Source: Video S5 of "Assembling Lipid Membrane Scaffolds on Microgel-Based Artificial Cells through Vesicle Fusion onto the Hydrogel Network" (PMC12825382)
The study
The authors make alginate hydrogel beads, roughly 100 µm across, by microfluidics as cell-free "artificial cells". They incubate them with small lipid vesicles (about 120 nm) of different compositions and study the lipid coating on the beads. No living cells are filmed.

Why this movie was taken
It is a fluorescence recovery after photobleaching (FRAP) experiment on one bead incubated with equimolar DOTAP:DOPC vesicles (DOTAP is positively charged, DOPC neutral). It is the comparison for the same test with DOTAP:DOPE vesicles. Yellow is the fluorescent lipid label, typically rhodamine-PE at 0.3 mol %; the alginate is not stated to be labelled here. Part of the coating is bleached with full laser power, and the first frame appears to be already after bleaching. Single panel, confocal; 30 frames, about 10 s apart by the printed clock (00:00:00 to 00:04:50, read as h:min:s). Scale bar 20 µm.

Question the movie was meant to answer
How does fluorescence in the bleached part of the coating behave over time after bleaching, compared with the rest of the coating?

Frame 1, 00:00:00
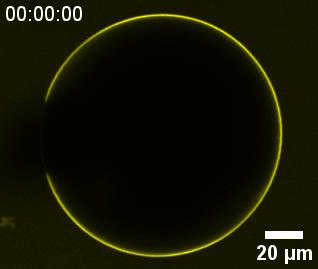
The lipid coating forms a thin, continuous shell on a negatively charged alginate bead, here about 125 µm across. DOTAP's positive headgroups probably hold it there by electrostatic attraction to the alginate carboxylates. The labelled lipid stays at the surface and the gel core is dark, as expected if 120 nm vesicles are too large for alginate's mesh, which is typically nanometres to tens of nanometres. The faint signal in the surrounding medium is probably unbound vesicles.

The shell could be a layer of intact, adsorbed vesicles or a fused, continuous bilayer, and both would look like this smooth rim at confocal resolution. Bleaching tests the difference. In a connected fluid bilayer, unbleached lipids should diffuse in from the gap's edges, whereas in separate, pinned vesicles each lipid stays confined and the gap should persist. Fresh vesicles binding from solution would instead refill it along its whole length.

At this moment the label has been destroyed along an arc of roughly 40 µm, leaving almost no signal, while the rest of the shell stays bright. The gap's ends are abrupt, so little lipid has visibly mixed across them so far. The medium beside the gap is also dimmer, probably because the laser bleached free vesicles there too.

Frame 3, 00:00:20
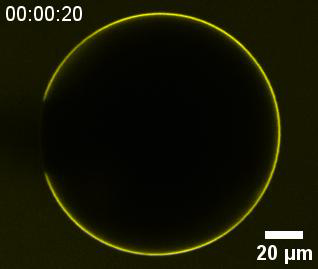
The lipid coating has not begun to recover. After 20 s, the labelled lipid still ends abruptly at both sides of the bleached arc, which remains about 40 µm long. The whole bead has drifted by about 1 µm, carrying the gap with it.

In fluid supported bilayers, lipids typically diffuse at about 1–4 µm²/s, so they should have spread roughly 6–12 µm in from each end by now. The study's companion DOTAP:DOPE bead, bleached over a similar arc, is a closer benchmark: its edges blur at roughly 0.4 µm²/s, which would give about 4 µm. No such blurring is visible here, so this coating's lipids are much slower or confined, as expected for adsorbed, unfused vesicles. A fused bilayer strongly immobilised on the alginate, or one broken into patches, would look similar.

The arc brightens only in step with the medium beside it, so few fresh vesicles are binding there, perhaps because bleached vesicles still occupy the surface. The medium's dim zone is filling in and becoming more diffuse, probably as free vesicles mix by diffusion or flow. That contrasts with the fixed gap in the coating.

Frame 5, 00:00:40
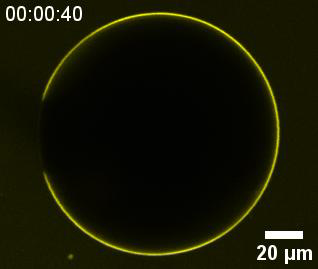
The lipid coating still shows no exchange between its bleached and unbleached parts. The gap remains about 40 µm long with abrupt ends, and the bead has carried it along in a drift of about half a micrometre. After 40 s, lipids moving at 1–4 µm²/s would have spread roughly 9–18 µm from each end, approaching the gap's middle. Blurring of no more than 1–2 µm would put long-range diffusion at a few hundredths of a µm²/s or less. This strengthens the case for confined lipid, but cannot separate intact vesicles from a patchy or immobilised bilayer.

The medium beside the gap is recovering: its dim zone has faded and shifted along the bead, suggesting slow flow as well as diffusion. Labelled vesicles are therefore probably reaching the bleached surface again, yet it gains no clear signal beyond that of the medium, so few seem to bind. The bright particle newly in the medium is probably a vesicle aggregate drifting through the focal plane.

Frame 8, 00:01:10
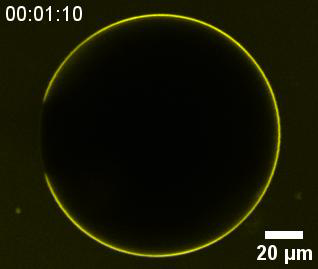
The coating stays locked in place while the fluid around it exchanges. At 70 s the bleached arc is still about 40 µm long, with abrupt ends. Lipids moving at 1–4 µm²/s would have spread roughly 12–24 µm from each end, enough to refill much of the arc. The same blur limit of 1–2 µm now puts long-range diffusion at or below about 0.03 µm²/s.

The dim zone in the medium has nearly gone, so labelled vesicles again surround the bleached surface, yet few seem to bind or replace those already there. The bead edge inside the arc carries only a very faint line, barely brighter than the medium. A similar line was there just after the bleach, so it is probably mostly label that survived it, and bleached lipid presumably still covers the gel. The gel core stays dark.

What is probably the same aggregate travelled about 22, 13 and then 2 µm in successive 10 s steps. The first steps are too fast for diffusion of a particle this size, which supports the earlier inference of flow, now apparently weakening locally. More aggregates are entering beside the unbleached coating on the opposite side of the bead.

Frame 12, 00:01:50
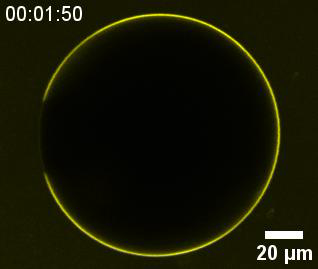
The coating still holds its lipids in place. At 110 s the bleached arc remains about 40 µm long with abrupt ends, although lipids at 1–4 µm²/s would have spread roughly 15–30 µm from each end, enough to reach the middle. The same 1–2 µm blur limit lowers the ceiling on long-range diffusion to about 0.02 µm²/s. The unbleached shell stays bright, so neither lipid loss nor imaging bleaching is hiding a recovery.

Inside the arc, the faint line on the bead edge now stands slightly clearer of the medium. The change is near the limit of detection, and could be slow vesicle binding or label left after bleaching seen against a settled medium; its lack of a gradient from the ends argues against lateral diffusion.

Several probable vesicle aggregates pass the bead. A large diffuse clump sweeps along the unbleached coating, its centre about 6–8 µm away, and goes by without leaving lipid behind. A smaller one follows it to about 9 µm from the coating without attaching, while fainter ones go round the other side, as expected for flow dividing around an obstacle. The earlier aggregate near the bleached side leaves view.

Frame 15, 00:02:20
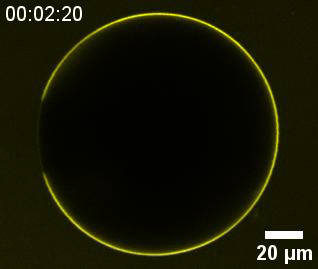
The coating's lipids remain where they were, with no measurable exchange across the gap's borders. At 140 s the bleached arc is still about 40 µm long and abrupt at both ends, while the bead drifts by less than 1 µm. Fluid bilayer lipids would have spread about 17–33 µm from each end, so the same blur limit now caps long-range diffusion near 0.015 µm²/s. The bright shell elsewhere shows no loss, so it has not visibly fed lipid into the gap.

The faint line on the bleached edge is slowly strengthening. Since 70 s it has gained on the medium beside it by about 1% of the unbleached coating's brightness, equally near the ends and in the middle. Residual label alone would not grow, so a little vesicle binding or exchange from solution is likely, although some bleached dye may also be recovering by itself.

The probable vesicle aggregate comes within about 4 µm of the unbleached coating, then moves roughly parallel to it and fades, probably by leaving the focal plane. It moves about 3–5 µm per 10 s, and no attachment is visible, as expected if flow passes around the bead.

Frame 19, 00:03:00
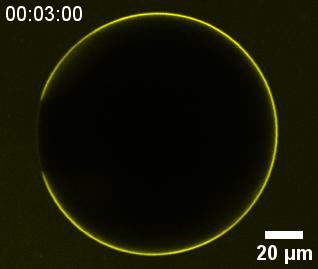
The lipid coating shows no lateral recovery over these 40 s, so nearly all its lipid behaves as immobile over micrometre distances. At 180 s the bleached arc is still about 40 µm long with abrupt ends, and it has moved only with the bead's drift of less than 1 µm. Fluid bilayer lipids at 1–4 µm²/s would have spread roughly 19–38 µm from each end, reaching the middle even at the slow limit. The same blur limit now caps long-range diffusion near 0.01 µm²/s.

The faint line on the bleached edge keeps gaining on the medium, by just under 1% of the unbleached coating's brightness in this interval. The gain is even along the arc, which fits vesicles binding or exchanging very slowly from the adjacent medium. The aggregate that passed the bead left no bright spot on the coating, which supports the earlier reading that it did not attach.

Photodamage from the intense bleach could also have stiffened the arc. The study's DOTAP:DOPE bead argues against that as the main cause, since a similar bleached arc there does refill from its ends.

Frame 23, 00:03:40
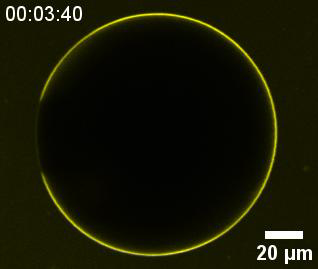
The lipid coating still does not exchange label between its bleached and unbleached parts. At 220 s the arc is still about 40 µm long, with abrupt ends that moved only with the bead's drift of roughly half a micrometre. The added time barely tightens the ceiling on long-range diffusion, which stays near 0.01 µm²/s. The faint line along the bleached edge continues its slow, even gain, at a fraction of a per cent of the unbleached coating's brightness in this interval, so any vesicle binding or exchange remains very slow.

The coating beside one end of the gap is about 20% dimmer than most of the shell over several tens of micrometres, and it stays so. A weaker dim stretch, about 12%, lies on the directly opposite side of the bead. Such a paired pattern probably reflects how the excitation light meets dye molecules oriented in the membrane, rather than less lipid there, so it says little about whether lipid moves.

A faint particle, probably another vesicle aggregate, is now in the medium about 18 µm from the unbleached coating, so the fluid is still moving material past a static shell.

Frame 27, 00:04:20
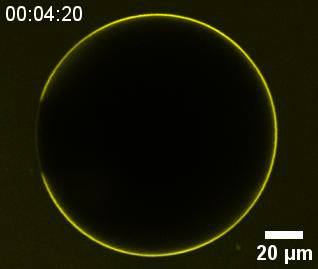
The coating's lipids stay put even though the surrounding fluid now flows briskly past them. At 260 s the bleached arc is still about 40 µm long with abrupt ends, and its faint line is at most marginally stronger than 40 s ago. Lipids moving at 1–4 µm²/s would have spread roughly 23–46 µm from each end by now. The ceiling on long-range diffusion slips just under 0.01 µm²/s.

The probable vesicle aggregate travels about 12–18 µm in each 10 s step, closing to about 10 µm from the unbleached coating and then following the bead's curve. Such steady, directed motion fits flow diverted around an obstacle. A fainter particle passes within about 5 µm of one end of the bleached arc and does not visibly attach. The bead barely shifts meanwhile, so it has probably settled on the chamber floor.

Flow should keep delivering vesicles, so supply is unlikely to explain the nearly empty arc. More likely, bleached lipid still occupies the surface and neither leaves nor makes much room, with its positive charge perhaps repelling newcomers. This applies equally to pinned vesicles and an immobilised bilayer.

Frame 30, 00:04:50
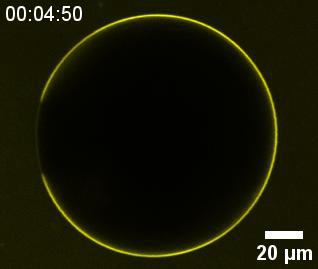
Over the whole 290 s, the DOTAP:DOPC coating keeps its lipids where they were bleached. The arc still spans about 40 µm, and its ends are as sharp as at the start, so in-plane diffusion is below roughly 0.002 µm²/s. The rest of the shell stays bright. The faint line in the arc gains nothing clear in these last 30 s, but since 70 s it has risen by about 3–4% of the unbleached coating's brightness, evenly along its length. That is what slow binding or exchange of vesicles from solution would do, and not what lipid spreading from the ends would do.

Meanwhile the fluid keeps exchanging: the vesicle aggregate moves another 18 µm or so and leaves view, and another faint particle appears about 12 µm from the unbleached coating.

The simplest reading is intact, unfused vesicles pinned to the alginate, though a patchy or immobilised bilayer remains possible. The study's DOTAP:DOPE bead, with a bleached arc of similar length, refills inward from both ends at roughly 0.4–0.5 µm²/s, at least 200 times faster. That contrast fits other work in which DOTAP:DOPE liposomes fuse with membranes and DOTAP:DOPC ones do not [PMC12312148].

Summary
The DOTAP:DOPC lipid coats a gel bead about 125 µm across, probably because cationic DOTAP binds the alginate's carboxylates. The labelled lipid stays at the surface and the gel core remains dark throughout. At 0 s, bleaching has removed nearly all label from an arc about 40 µm long. Through 290 s the arc keeps its length and its ends stay as sharp as at the start, moving only with the bead, whose net drift is about 2.5 µm. Lipids in a fluid bilayer (1–4 µm²/s in other systems) would have spread tens of micrometres. Long-range diffusion here is below roughly 0.002 µm²/s. The study's DOTAP:DOPE bead, bleached over a similar arc, refills from both ends at roughly 0.4–0.5 µm²/s.

The surrounding fluid behaves differently. Its dim zone beside the arc has mostly filled in by about 70 s, and particles, probably vesicle aggregates, drift past without visibly attaching. Labelled vesicles therefore probably reach the arc, yet few bind. Intact vesicles pinned side by side explain this most simply, but a patchy or immobilised bilayer would look the same. On another hydrogel, unruptured adsorbed vesicles likewise showed no recovery [PMC10530932].

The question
The bleached part stays nearly dark for 290 s while the rest of the coating stays bright. The frames at 0, 40, 140, 220 and 290 s show the same gap, with no signal spreading in from its ends. The movie answers this clearly: there is no measurable lateral recovery. Recovery is not strictly zero, however. A faint line along the arc, present from the start, rises slowly and evenly, gaining about 3–4% of the unbleached coating's brightness between 70 and 290 s. Any earlier gain is hidden by the refilling medium. Without a pre-bleach frame, no true recovered fraction can be given. Why the lipid is immobile cannot be settled here, though the DOTAP:DOPE contrast points to the neutral lipid, and makes bleach damage a less likely cause.

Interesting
1. The faint line on the bleached edge strengthens without a gradient from the gap's ends. It most likely means slow vesicle binding or exchange, though spontaneous recovery of some bleached dye or light from the refilled medium could contribute. Confidence that it rises is good, confidence in the cause is low. Washing away free vesicles before bleaching, or adding vesicles with a second label afterward, would separate these.

2. The coating is about 20% dimmer over tens of micrometres beside one end of the gap, and about 12% dimmer directly opposite, throughout the movie. The paired pattern suggests polarised excitation of dye oriented in the membrane more than uneven lipid coverage. The dimness is certain, its cause is not. Rotating the polarisation, or the bead, would tell.

3. Aggregates pass within about 4 µm of the unbleached coating, and about 5 µm of the bleached arc, without visible attachment. A saturated, positively charged coating may repel further lipid, though flow or a focal offset could also explain it. Confidence is low, from very few particles. Zeta potential and binding to bare versus coated beads, at several salt concentrations, would test it.

